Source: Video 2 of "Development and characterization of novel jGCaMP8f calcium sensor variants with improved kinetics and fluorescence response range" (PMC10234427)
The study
The authors make point mutants of the green calcium sensor jGCaMP8f, measure them in solution, and compare them in living cultured cells.

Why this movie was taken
Videos 1-3 show HEK293T cells transfected with a sensor and stimulated with ATP (50 µM final, added as a bolus) at 37 °C. The caption does not name the sensor; from the order in the matching figure this is probably the L27A variant, but it could be jGCaMP8f or F366H. The sensor is brighter when calcium rises. Widefield fluorescence, 100x objective, 470 nm excitation. Top: false-colour image (colour scale not given), with a boxed region of interest labelled 1 and a white scale bar (unlabelled; probably 20 µm, as in the figure). Bottom: plot labelled EX470, axis 1100 to 3500, apparently the intensity in the box, drawn as time passes. The clock runs from 0.00 to 40.60 s, about 0.1 s per frame. A yellow square seen at top left in the last frame is not explained; the time of ATP addition is not stated.

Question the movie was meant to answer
Does sensor fluorescence in the boxed region change after ATP, and with what size and time course?

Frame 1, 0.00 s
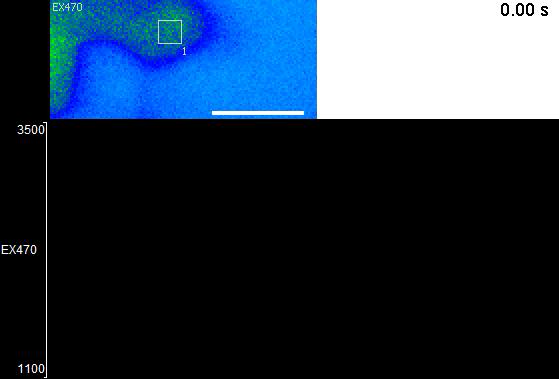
HEK293T cells carry their own ATP receptors, chiefly Gq-coupled P2Y types. From other work, extracellular ATP drives these receptors to activate phospholipase C, which makes IP3, and IP3 opens calcium channels in the endoplasmic reticulum. Calcium floods the cytosol, then falls as SERCA pumps refill the store and plasma-membrane pumps export it; entry through store-operated channels can prolong the rise. The sensor joins calmodulin and its target peptide to a circularly permuted GFP. When calmodulin binds calcium it grips the peptide, and the chromophore brightens. The trace will therefore combine the cell's calcium handling with the sensor's own affinity and kinetics, which the mutation may alter.

The cells are probably at rest now, with cytosolic calcium around 100 nM or below and most sensor calcium-free. The boxed cell shows only a modest, fairly even signal above the surrounding field, with no local hot spot. The cell area at the adjacent edge of the field is brighter, but that could mean more sensor or a thicker cell rather than higher calcium. The cell margins are soft because widefield collects out-of-focus light. With no trace drawn yet, one frame cannot prove a stable baseline, nor show whether ATP has arrived.

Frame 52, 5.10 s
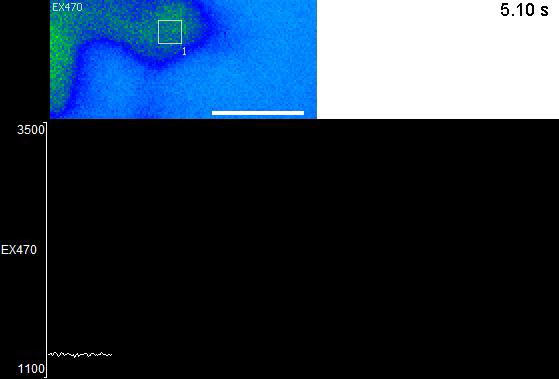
The boxed cell is holding its cytosolic calcium steady: leak into the cytosol and removal by the pumps are in balance, at least as far as this sensor can tell. Its signal stays near 1300 on the plot for the full five seconds, with only small, fast jitter and no upward drift, and the brighter neighbouring cell area does not change either. This supplies the baseline that the first frame could not, and makes it less likely that the cell was caught on the rise or decline of a spontaneous calcium transient.

The flat trace also argues against appreciable bleaching of the sensor so far. It does not give the resting calcium concentration, because the raw value also depends on sensor amount, cell thickness and background light. Gq-driven release usually starts within seconds of ATP reaching the receptors, so effective ATP has probably not yet arrived, although a short signalling delay cannot be excluded.

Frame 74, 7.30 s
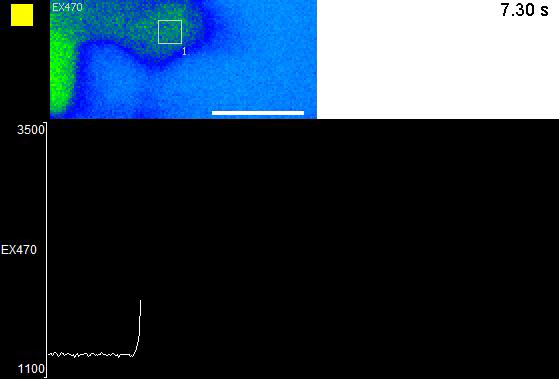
Calcium is now entering the cytosol of the field-edge cell faster than its pumps can clear it, while the boxed cell is still essentially at rest. The trace leaves its baseline at 6.9-7.0 s, creeps up, then accelerates to about 1800 by 7.3 s. Such a slow foot and steep upstroke fits IP3-driven release, since calcium itself helps open IP3 receptors, although the sensor's cooperative calcium binding would also steepen the curve.

The field-edge cell area brightens in step with the trace, whereas the boxed part has not yet risen above its noise. In the companion movies box and trace rise within about 0.1 s of each other, so a display delay is an unlikely excuse; the plotted trace very probably reports the field-edge cell, or one behaving like it. I therefore read calcium in the boxed cell from its image.

The square appears at 6.9 s, about 0.1 s before the trace lifts, and probably marks ATP addition. In the companion movies the upstroke follows the square by roughly 0.4 and 1.2 s. A tenth of a second is very short for receptor, phospholipase C and IP3 to act in turn, so ATP may have arrived slightly before the mark.

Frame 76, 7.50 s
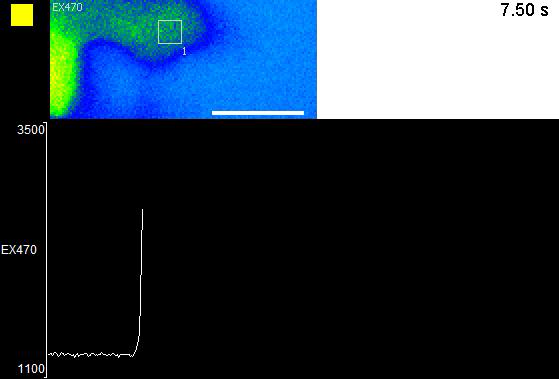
The field-edge cell's cytosol is filling with calcium at close to its fastest rate so far, and the boxed cell is just beginning to respond. The trace, which follows the field-edge cell, climbs from about 1800 to 2300 at 7.4 s and 2700 at 7.5 s, roughly twice baseline. The two steps are similar, the second slightly smaller, so the acceleration has ended. Probably most available IP3 receptors there are now open; partial filling of the sensor could also begin to flatten the curve. In other work jGCaMP8f responds within milliseconds (PMC10060165), so if this variant is similar, calcium release rather than sensor binding sets the pace.

The boxed cell's first rise is not at its border with the field-edge cell but in a patch about midway between that border and the box, which has started to brighten by 7.5 s while the box itself has barely moved. A local start away from the neighbour suggests the boxed cell's own release, triggered slightly later by the same ATP, rather than a wave passed on from the field-edge cell.

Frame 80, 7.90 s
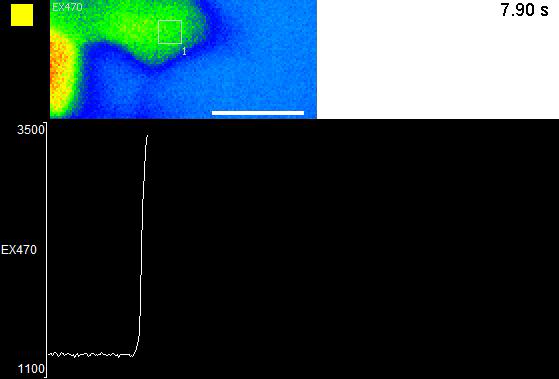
A calcium wave is spreading through the boxed cell, while the field-edge cell's net rise slows sharply. In the boxed cell the patch that brightened first spreads both toward the far tip and back toward the field-edge cell; the early part of the rise reaches the tip about 0.3 s after the patch, or very roughly 50 µm per second if the bar is 20 µm. IP3-driven release that recruits its neighbours through calcium would spread this way, although ATP or IP3 reaching the parts of the cell at different times could contribute. The patch may also extend beyond the cropped field.

By 7.9 s the boxed part is only some 35-40% of the way up, but the trace has climbed to about 3050, 3240, 3330 and 3380 in ever smaller steps, some 2.6 times baseline. That trace fits the field-edge cell, which has nearly stopped brightening at its far end. High calcium is known to inhibit IP3 receptors and drive SERCA and plasma-membrane pumps harder, while the store loses its gradient; a sensor nearing saturation would flatten the curve in the same way.

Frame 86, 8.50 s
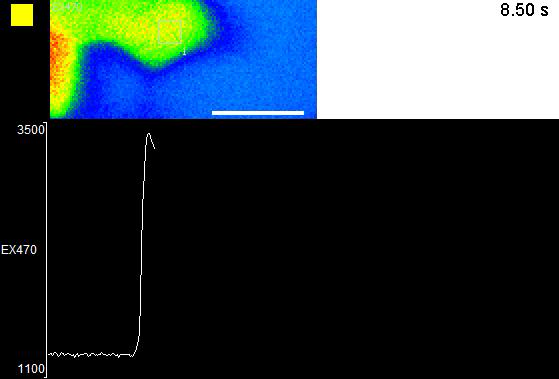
The two cells are now out of phase: the field-edge cell is passing its calcium peak while the boxed cell is still filling. The trace tops out near 3400 at about 8.0 s, roughly 2.6 times baseline and about a second after the first rise, then eases to about 3250 by 8.5 s; the part of the field-edge cell farthest from the boxed cell levels off at about 8.2 s. Only some 7% of the rise is lost, at a small fraction of the upstroke's speed. IP3 receptor inactivation and a partly drained store probably cut release while SERCA and plasma-membrane pumps run hard; continuing release or store-operated entry may slow the fall.

The quick turn without a long plateau argues against deep sensor saturation, though partial saturation could still round the peak. In other work jGCaMP8f is far faster than this, so sensor unbinding should not limit the decline unless the mutation slows it.

The boxed part passes half of its rise at about 8.0 s and reaches nearly 90% by 8.5 s, some 0.6 s behind the trace at half-height.

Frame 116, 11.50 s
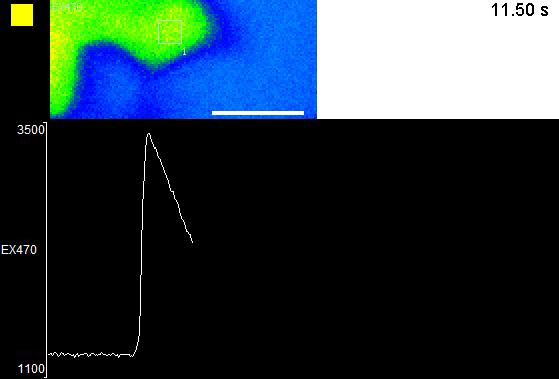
Both cells have now passed their calcium peaks and are clearing their cytosol, the boxed cell later than its neighbour. The boxed part peaks at about 9.0 s, a second after the trace, and still holds roughly 70% of its rise at 11.5 s on the displayed scale. The trace, following the field-edge cell, falls from about 3250 to 2370 at a nearly constant 300 units per second, leaving about half of the rise some 3.5 s after its peak, whereas its upstroke took about one second.

If free calcium alone set a first-order removal, the fall should slow as calcium drops. Its straightness may mean that SERCA and plasma-membrane pumps work near capacity, or that fading release still partly offsets them; a sensor near the top of its range, or one that binds calcium cooperatively, would also straighten the fall. No second rise appears, so there is no oscillation so far.

The order of the peaks repeats the order of the upstrokes, as expected of two cells responding separately to the same ATP; unequal sensor amount or thickness could explain a difference in brightness but not in timing.

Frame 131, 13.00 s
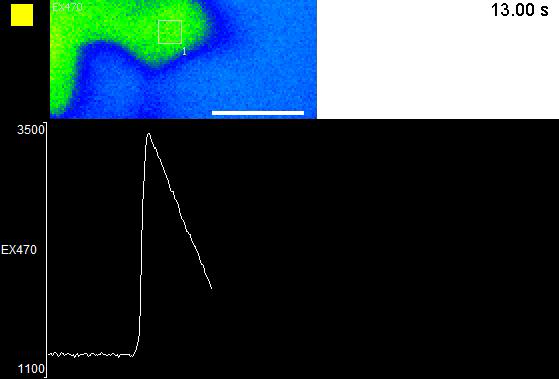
Both cells are still clearing calcium steadily, with no second release. The trace falls from about 2370 to 1940, close to 290 units per second and almost the earlier pace, leaving some 30% of the field-edge cell's rise about five seconds after its peak. The boxed cell passes half of its own rise at about 12.9 s, nearly four seconds after its peak. The boxed part, the joining strip and the field-edge area dim together; the surroundings fade only slightly, as out-of-focus light from the cells falls, so a loss of illumination does not explain it.

The line staying straight well below half-height makes a sensor near the top of its range a weaker explanation on its own. It does not require pumps at capacity either: GCaMP sensors bind calcium cooperatively, so through mid-range their fluorescence can fall almost linearly while free calcium decays exponentially. SERCA and plasma-membrane pumps probably share the removal. Any store-operated entry is too small to hold a plateau at this level, though a lower one remains possible.

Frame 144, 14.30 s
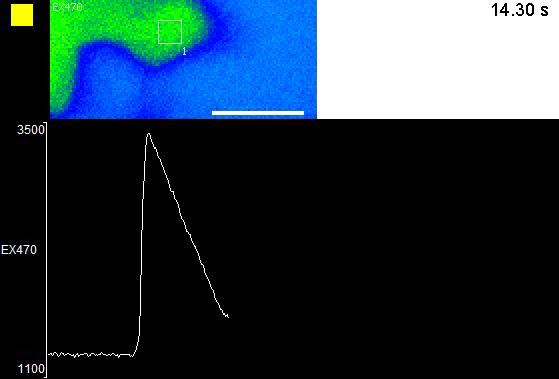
Calcium removal in the field-edge cell is beginning to lose pace as its cytosol nears the resting level, and the boxed cell follows behind. The trace falls from about 1940 to 1700 by 13.9 s, at roughly 250 units per second, then only to about 1670 by 14.3 s, leaving some 17% of the rise. This last bend is larger than the baseline jitter but only about 0.4 s long, so it could still be a brief pause. The boxed part still holds about a third of its own rise, and it, the joining strip and the field-edge area all keep dimming, with no local second release.

A bend at this height is what a cooperative sensor should show as it empties into the foot of its binding curve, and what SERCA and plasma-membrane pumps should show as calcium falls and they lose substrate. This further weakens pumps at capacity throughout. A low store-operated influx or residual IP3-driven release could also be holding calcium up; a lasting level above 1300 would favour those, while a slow return to it would favour simple clearance.

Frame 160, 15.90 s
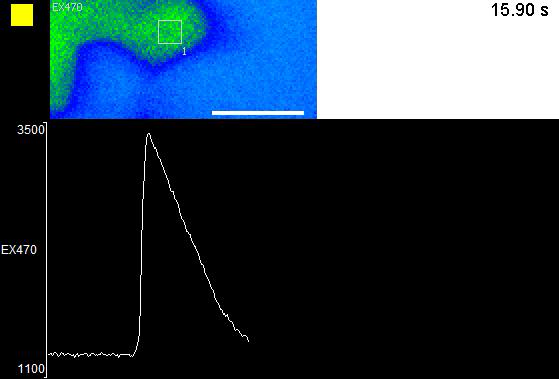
The pumps have brought the field-edge cell most of the way back to resting calcium, and its clearance is slowing; the boxed cell still has further to go. The trace falls from about 1670 to 1440, leaving roughly 6% of the rise above the 1300 baseline. Its pace averages about 145 units per second, half that of the straight stretch, so the bend at 14.30 s was a lasting slowdown rather than just a brief pause. The boxed part keeps roughly a fifth of its rise on the displayed scale and is still dimming, as are the joining strip and field-edge area, with no local second release.

Losing about two thirds of the remaining signal in 1.6 s fits simple clearance, in which SERCA and plasma-membrane pumps slow as their substrate runs out. The sensor's cooperative binding probably shapes this tail too, so 6% of the signal need not mean 6% of the calcium rise. Store-operated entry or residual IP3-driven release is not holding a plateau at the 17% level I considered at 14.30 s; only a smaller contribution remains possible, and the trace has not yet levelled off.

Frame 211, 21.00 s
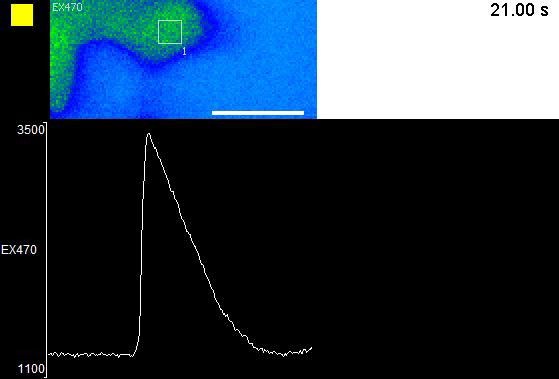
The pumps have returned the field-edge cell's cytosol to rest, but the boxed cell may not have come fully down, and calcium may now be starting to climb again. The trace falls from about 1440 to the old baseline by roughly 18.5 s, some ten and a half seconds after the peak, and stays there for less than a second. There SERCA and plasma-membrane pumps outlasted the release, leaving no plateau of store-operated entry that this sensor can detect, and the return to the same baseline argues against much bleaching. The boxed part bottoms out at 19-20 s with roughly a tenth of its rise left on the displayed scale, so a little calcium supply may persist in that cell.

From about 19.5 s the trace drifts up to about 1370-1380. This is only some 3% of the first rise, but it exceeds the baseline jitter. The field-edge area brightens slightly, while the boxed part barely changes. If ATP still drives IP3 production, recovering IP3 receptors and a refilled store could be starting a second release, as in the calcium oscillations known from other cells. Slow store-operated entry or focus drift could look the same; a steep upstroke would favour release.

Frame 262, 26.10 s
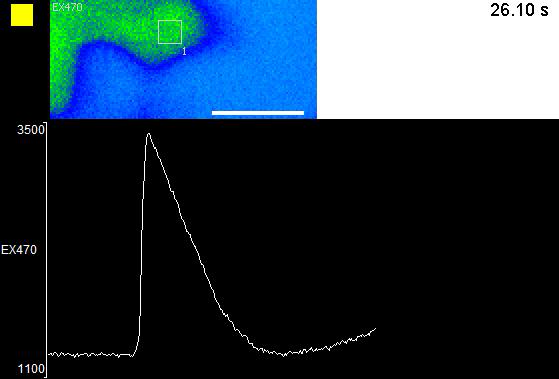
Calcium is climbing in the cytosol again, slowly and in both cells together, so entry or release now slightly outpaces the pumps. The trace rises from about 1380 to 1560, roughly 12% of the first rise, at some 35-40 units per second: over a hundred times slower than the first upstroke. The boxed part, joining strip and field-edge area brighten together with no visible front, while the surroundings and cell outline hold steady, so focus drift or brighter illumination is less likely.

The first response had a foot lasting well under a second; this ramp has lasted over six without a spike. It therefore looks more like slow store-operated entry, or a modest IP3-driven leak, than a second regenerative release. A shared climb in cells whose first responses were half a second apart also points to something common to both, such as persisting ATP or entry of similar age after store release. My note at 21.00 s treated the field-edge cell's return to baseline as evidence against such entry, but it may simply have developed late. The ramp could also be the pacemaker rise that precedes spikes in other oscillating cells; a sudden steepening would favour that, a plateau sustained entry.

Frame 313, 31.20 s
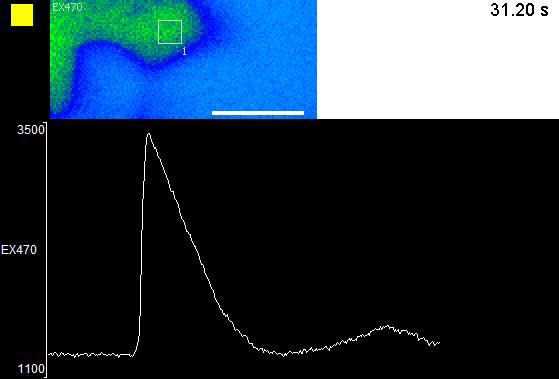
The second calcium rise has turned over by itself in both cells, and removal is again ahead of supply. The trace peaks near 1580 at about 27 s, only some 13% of the field-edge cell's first rise, then falls to roughly 1420 by 30.5 s and hovers there, still above the 1300 baseline. The boxed part peaks at almost the same time, about 27.4 s, and looks proportionally larger, perhaps a quarter of its own first rise on the displayed scale, partly because it started from a higher level. Boxed part, joining strip and field-edge area then dim together, with no visible front.

This is neither the spike nor the plateau I proposed at 26.10 s, so steady store-operated entry now looks less likely. A weak, damped oscillation of IP3-driven release is plausible, as is entry that faded as the store refilled; receptor desensitisation or ATP breakdown could contribute, and would act on both cells at once.

The trace's fall averages about 50 units per second, against some 145 through similar levels after the first peak. Some supply probably continues alongside the pumps, although calmodulin-activated plasma-membrane pumps may also have been more active after the larger rise.

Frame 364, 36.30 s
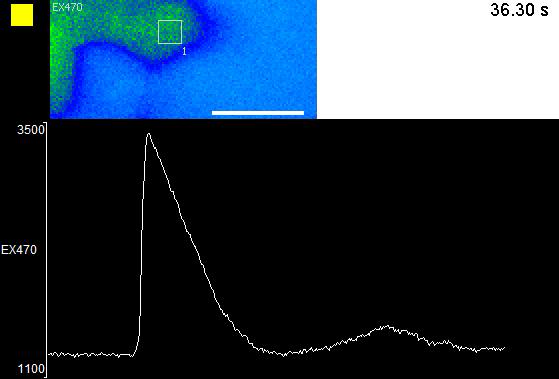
The pumps have undone most of the second calcium rise in both cells, and removal and supply are now nearly balanced. The trace holds near 1430 until about 32 s, slips to roughly 1350 by 34 s, then stays at about 1360-1380, slightly above the field-edge cell's original rest. The boxed part dims further, to below its level at 19-20 s, while the joining strip and field-edge area level off and the surroundings scarcely change.

The trace's remaining 3% of the first rise is small but exceeds the baseline jitter, and bleaching would lower the signal, not raise it. After the first peak the field-edge cell did reach 1300, so a little supply probably persists there now: weak store-operated entry, which I played down at 31.20 s, or residual IP3-driven release. Slow background drift could also give so small an offset.

No third rise has begun. The trace's first two peaks were about 19 s apart, so a similar cycle would next peak near 46 s, after the recording ends; its absence cannot rule out a damped oscillation.

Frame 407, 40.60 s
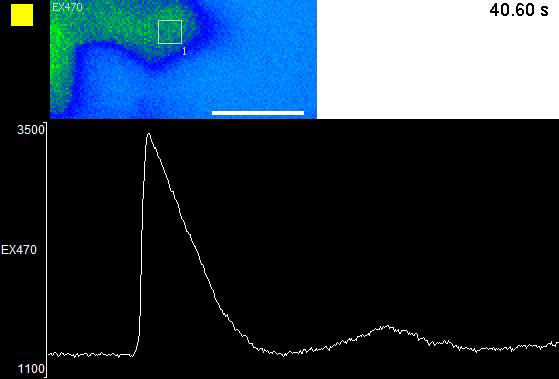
Calcium supply has edged ahead of the pumps for a third time in the field-edge cell, but only slightly, and the boxed cell does not visibly join it. The trace creeps from about 1365 to 1420 over the last 3-4 s, to some 5% of the first rise, at roughly 15 units per second, less than half the pace of the second ramp. The field-edge area brightens a little, while the boxed part holds level or still sinks slightly.

This climb begins some 18 s after the previous one began, close to the 19 s between peaks, which modestly favours a damped IP3-driven oscillation, now private to one cell. Fluctuating store-operated entry could look the same, and the recording ends before any turnover; slow drift of the whole image is less likely, since the boxed part does not follow.

The plotted response is therefore one large transient, about 2.6-fold in raw signal: up in roughly a second, half gone 3.5 s after the peak, and back to rest within about ten and a half. It very probably belongs to the field-edge cell; the boxed cell rose about 0.6 s later and fell more slowly. Uncorrected background makes that fold change an underestimate, and so few cells cannot separate the mutation's effects from the cells' own calcium handling.

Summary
In HEK293T cells, ATP is known to activate Gq-coupled P2Y receptors (P2Y1 in HEK293 cells, PMC12222587), phospholipase C and IP3, which opens calcium channels in the endoplasmic reticulum. SERCA and plasma-membrane pumps then clear the cytosol. This movie shows only the resulting sensor signal, in two neighbouring cells that respond separately. Both are steady until about 6.9 s. The field-edge cell surges first, together with the plotted trace, which peaks near 3400 at 8.0 s. The boxed cell starts about 7.4 s in a patch between the box and its neighbour; the rise spreads outward from there, passes half-height in the box at about 8.0 s and peaks near 9.0 s. Removal then overtakes supply: the trace falls almost linearly to about 1940 at 13 s, slows after 14 s and reaches baseline by roughly 18.5 s, while the boxed cell clears later. The straight stretch may reflect the sensor's cooperative binding as well as pumping. From about 19.5 s calcium climbs slowly in both cells, peaks near 27 s and sinks by 34 s. A last, slight rise, to 1420 on the trace, shows only in the field-edge cell. The later rises could be damped IP3-driven release or fluctuating store-operated entry.

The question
Partly. The boxed region clearly brightens: half-risen at about 8.0 s, peaking near 9.0 s, half gone by about 12.9 s, with a smaller second rise near 27 s. But the trace meant to measure it very probably reports the field-edge cell: it rises 0.6 s before the boxed part yet in step with that cell, whereas in the companion movies box and trace agree within 0.1 s. The trace's size and time course (about 2.6-fold in roughly a second, half gone 3.5 s after the peak, a second rise of 13%) therefore describe a sensor-expressing cell beside the box, and uncorrected background makes the fold change an underestimate. The 7.30, 7.50, 7.90 and 8.50 s frames show the mismatch. Attribution to ATP is also partial: the square, appearing at 6.9 s, probably marks addition, but no time is stated and no vehicle control is shown. So few cells cannot reveal the mutation's effect.

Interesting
First, the plotted trace and the boxed part disagree in timing. I am confident of the mismatch and fairly confident that the trace follows the field-edge cell, but not of the reason; a box displaced when the field was cropped is one guess. Re-extracting both regions from raw frames would settle it.

Second, the boxed cell's release begins at its own site and spreads through it in about 0.3 s, very roughly 50 µm per second if the bar is 20 µm, rather than arriving from its neighbour. I am fairly sure of the order, less of the speed or of the true starting point, which may lie outside the cropped field. Faster imaging of the whole cell, with caged IP3 or an IP3 receptor blocker, would test whether this is a regenerative wave or uneven ATP arrival.

Third, both cells show a slow second rise almost together, although their first responses were half a second apart, and only the field-edge cell shows a faint third. One companion movie has a similar slow second hump; the other does not. In osteoblasts ATP drives oscillations with 10-20 s periods (PMC8248741), so damped oscillation is plausible, but store-operated entry after a shared stimulus fits the synchrony as well. Longer recordings, calcium-free medium, and blocking Orai channels or IP3 receptors would separate these.

